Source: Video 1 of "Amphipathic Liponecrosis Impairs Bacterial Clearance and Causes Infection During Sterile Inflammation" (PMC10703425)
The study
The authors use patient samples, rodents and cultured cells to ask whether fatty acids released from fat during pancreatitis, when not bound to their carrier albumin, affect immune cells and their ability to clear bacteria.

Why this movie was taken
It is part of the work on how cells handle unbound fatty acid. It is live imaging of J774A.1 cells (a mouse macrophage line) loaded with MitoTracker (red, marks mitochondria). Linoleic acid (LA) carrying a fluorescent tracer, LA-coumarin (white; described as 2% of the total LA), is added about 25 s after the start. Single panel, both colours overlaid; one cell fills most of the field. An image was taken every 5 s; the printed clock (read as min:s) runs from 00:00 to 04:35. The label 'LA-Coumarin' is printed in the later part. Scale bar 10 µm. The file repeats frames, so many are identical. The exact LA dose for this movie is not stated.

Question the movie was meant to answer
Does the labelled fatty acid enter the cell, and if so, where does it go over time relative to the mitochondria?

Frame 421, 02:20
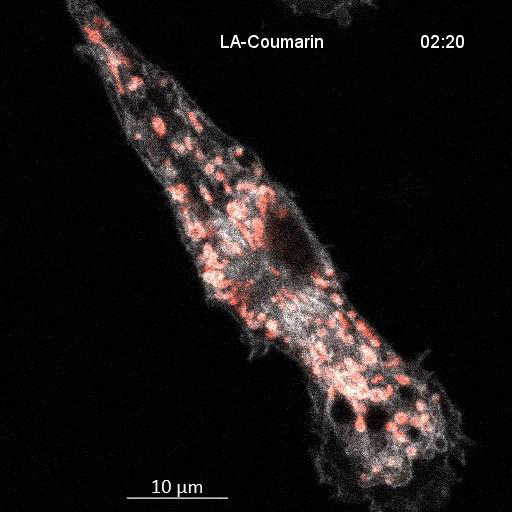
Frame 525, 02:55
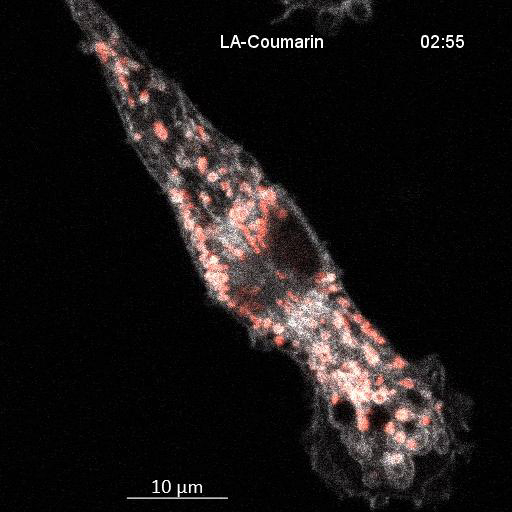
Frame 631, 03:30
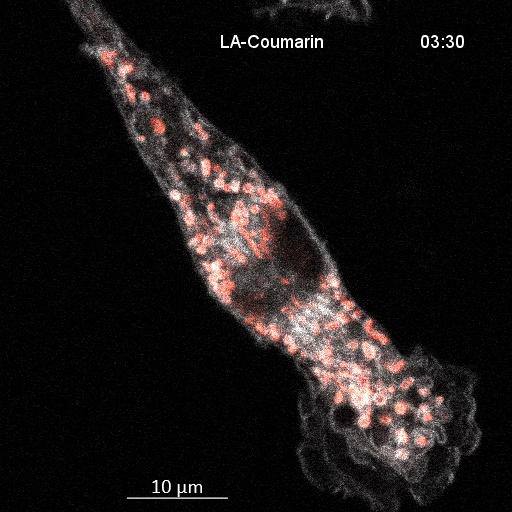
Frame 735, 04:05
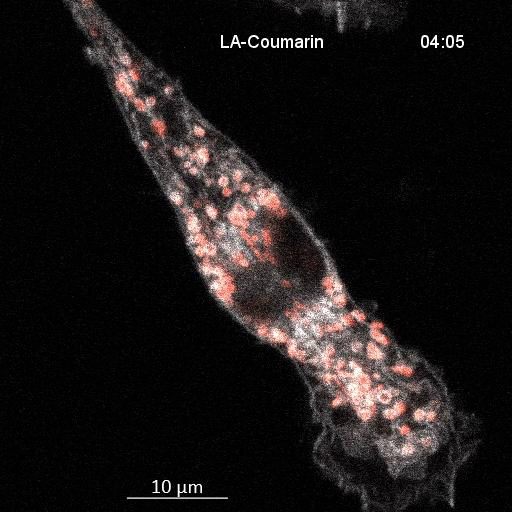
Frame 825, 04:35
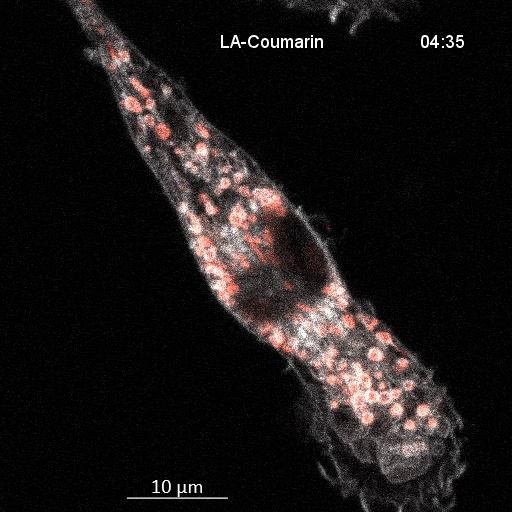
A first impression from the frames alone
Spherical mitochondria with an LA-bright shell around a MitoTracker-marked centre. Frames: from about 04:00 one blunt-end body, and by 04:35 several, show a continuous LA-coumarin rim with MitoTracker in the middle. At 00:55 the mitochondria looked filled with LA signal instead. Inference: LA or its products may now lie at the outer membrane, in wrapping ER, or in a boundary layer around a rounded or swollen mitochondrion. A classic doughnut should lack matrix dye in its centre. If the rim is real, it would say where the fatty acid accumulates. Alternatives are a better-centred optical section, MitoTracker-to-coumarin energy transfer or quenching, and release from overlay saturation.

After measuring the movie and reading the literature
Fatty acid outlines some mitochondria in one macrophage
A few minutes after linoleic acid was added, a minority of the round mitochondria in one macrophage showed the fatty acid as a ring; the authors' own figure shows these rings, and there the mitochondrial dye is also dim in the middle of several of them.

Some round mitochondria in this one macrophage do show the linoleic acid (LA) tracer as a ring. They are a minority: after 210 s, 11 of 41 followed tracks showed a clear rim at least once, 5 of 41 at least twice, and 1 of 41 had a consistently lowered centre; at 30-90 s the counts were 2, 0 and 0 of 33. White was not saturated in the bodies at any time, and simulated filled bodies with the movie's noise produced such a dip in at most 0.4% of cases, against 4.5-7.7% observed late. So the late rims are more than noise. The rise was not smooth: 180-210 s had 1.6%, and 16 of 50 ring detections fell in the last 20 s. Intermittent rims in tracked bodies precede 04:00.

The claim that MitoTracker sits in the middle is only partly supported. The overlay adds red to white and red clips where white is bright, which by itself makes the centre look redder. The authors' separate channels in Fig. 2F show several of the best LA rings as dim-centred MitoTracker bodies, while other round bodies remain filled.

The explanation I favour, at about even odds, is LA in the envelope membranes of mitochondria, visible as a ring where the interior is dye-poor. Very similar ring-looking spheroids form within minutes of uncoupling by CCCP, and LA depolarises these macrophages in the paper. This remains inference. Against a simple swelling story, bodies of equal size were rarely ringed earlier and often ringed only in the last 20 s (8 of 42 for the widest), and overall rounding was weak and noisy. A change in optical section is therefore a serious rival; image sharpness was stable, but depth was not controlled. LA moving to the outer membrane or wrapping ER around a filled matrix is not excluded for some bodies, but cannot be resolved here. No vehicle control, organelle markers or electron microscopy exist for this experiment, and Videos 2-4 are too coarse to test repetition.

The source paper uses this cell in Fig. 2F, shows the rings, and writes that LA 'rapidly enriched around' mitochondria, explained by cardiolipin binding. Its supplements add only uptake and depolarisation graphs. The finding is thus already displayed by the authors; what is added here is counts, timing and the warning that the merged colours overstate a red centre.

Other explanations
1. Change of optical section (about 30%): for, rims flicker within tracked bodies and bunch in the last 20 s at fixed size. Against, fine-structure contrast stayed at 0.117-0.126 after 00:50, so there was no general loss or gain of sharpness; that does not exclude a shift in depth.
2. LA in outer membrane or wrapping ER around a MitoTracker-filled matrix, the reader's reading (about 12%): for, some bodies in Fig. 2F are filled with MitoTracker under a paler LA centre, and raw centre/rim R-G is 1.29. Against, clipping inflates that ratio, and several best LA rings are MitoTracker rings too. A rim outside the red edge cannot be resolved.
3. Quenching or energy transfer in the centre (about 5%): predicts dark LA where MitoTracker is bright; several clearest rings show dim MitoTracker there. Not excluded for filled bodies.
4. Overlay saturation or noise making the rim (about 3%): white unsaturated; noise gives 0-0.4%. The overlay does explain much of the red-centre look.

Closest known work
Nearest: PMC10703425 (source, opened): same cell, same rings shown in Fig. 2F and described as LA around mitochondria. Left as new: only counts, timing and the overlay warning.
PMC5762872 (opened): CCCP turns tubular mitochondria into ring-looking spheroids with little matrix signal in the centre within minutes, no fission; by EM many are indented or vase-shaped, some with ER in the lumen. Same: time scale, ring look, dim centre. Differs: uncoupler, matrix-targeted fluorescent proteins, MEF/HeLa, no fatty acid tracer.
PMC9045865 (opened): LA-coumarin with MitoTracker Red in endothelial cells, uptake and loss of red reversed by albumin; no ring described in passages read.
PMC6994599 (abstract only): drug-driven mitochondrial swelling without depolarisation.

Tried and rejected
Whole-field ring filter: fired equally early and late on gaps between organelles; discarded. Ring search in the crowded neck: 0.14-0.30 at all times, not specific. Screen-blend overlay: rejected, overlay is additive. White saturation as the cause of the early filled look: rejected. My first idea that rounding and size alone explain the rings: weakened by the size-matched counts. A steady rise in rings: not supported, the excess is late and bunched. Videos 2-4: too coarse.

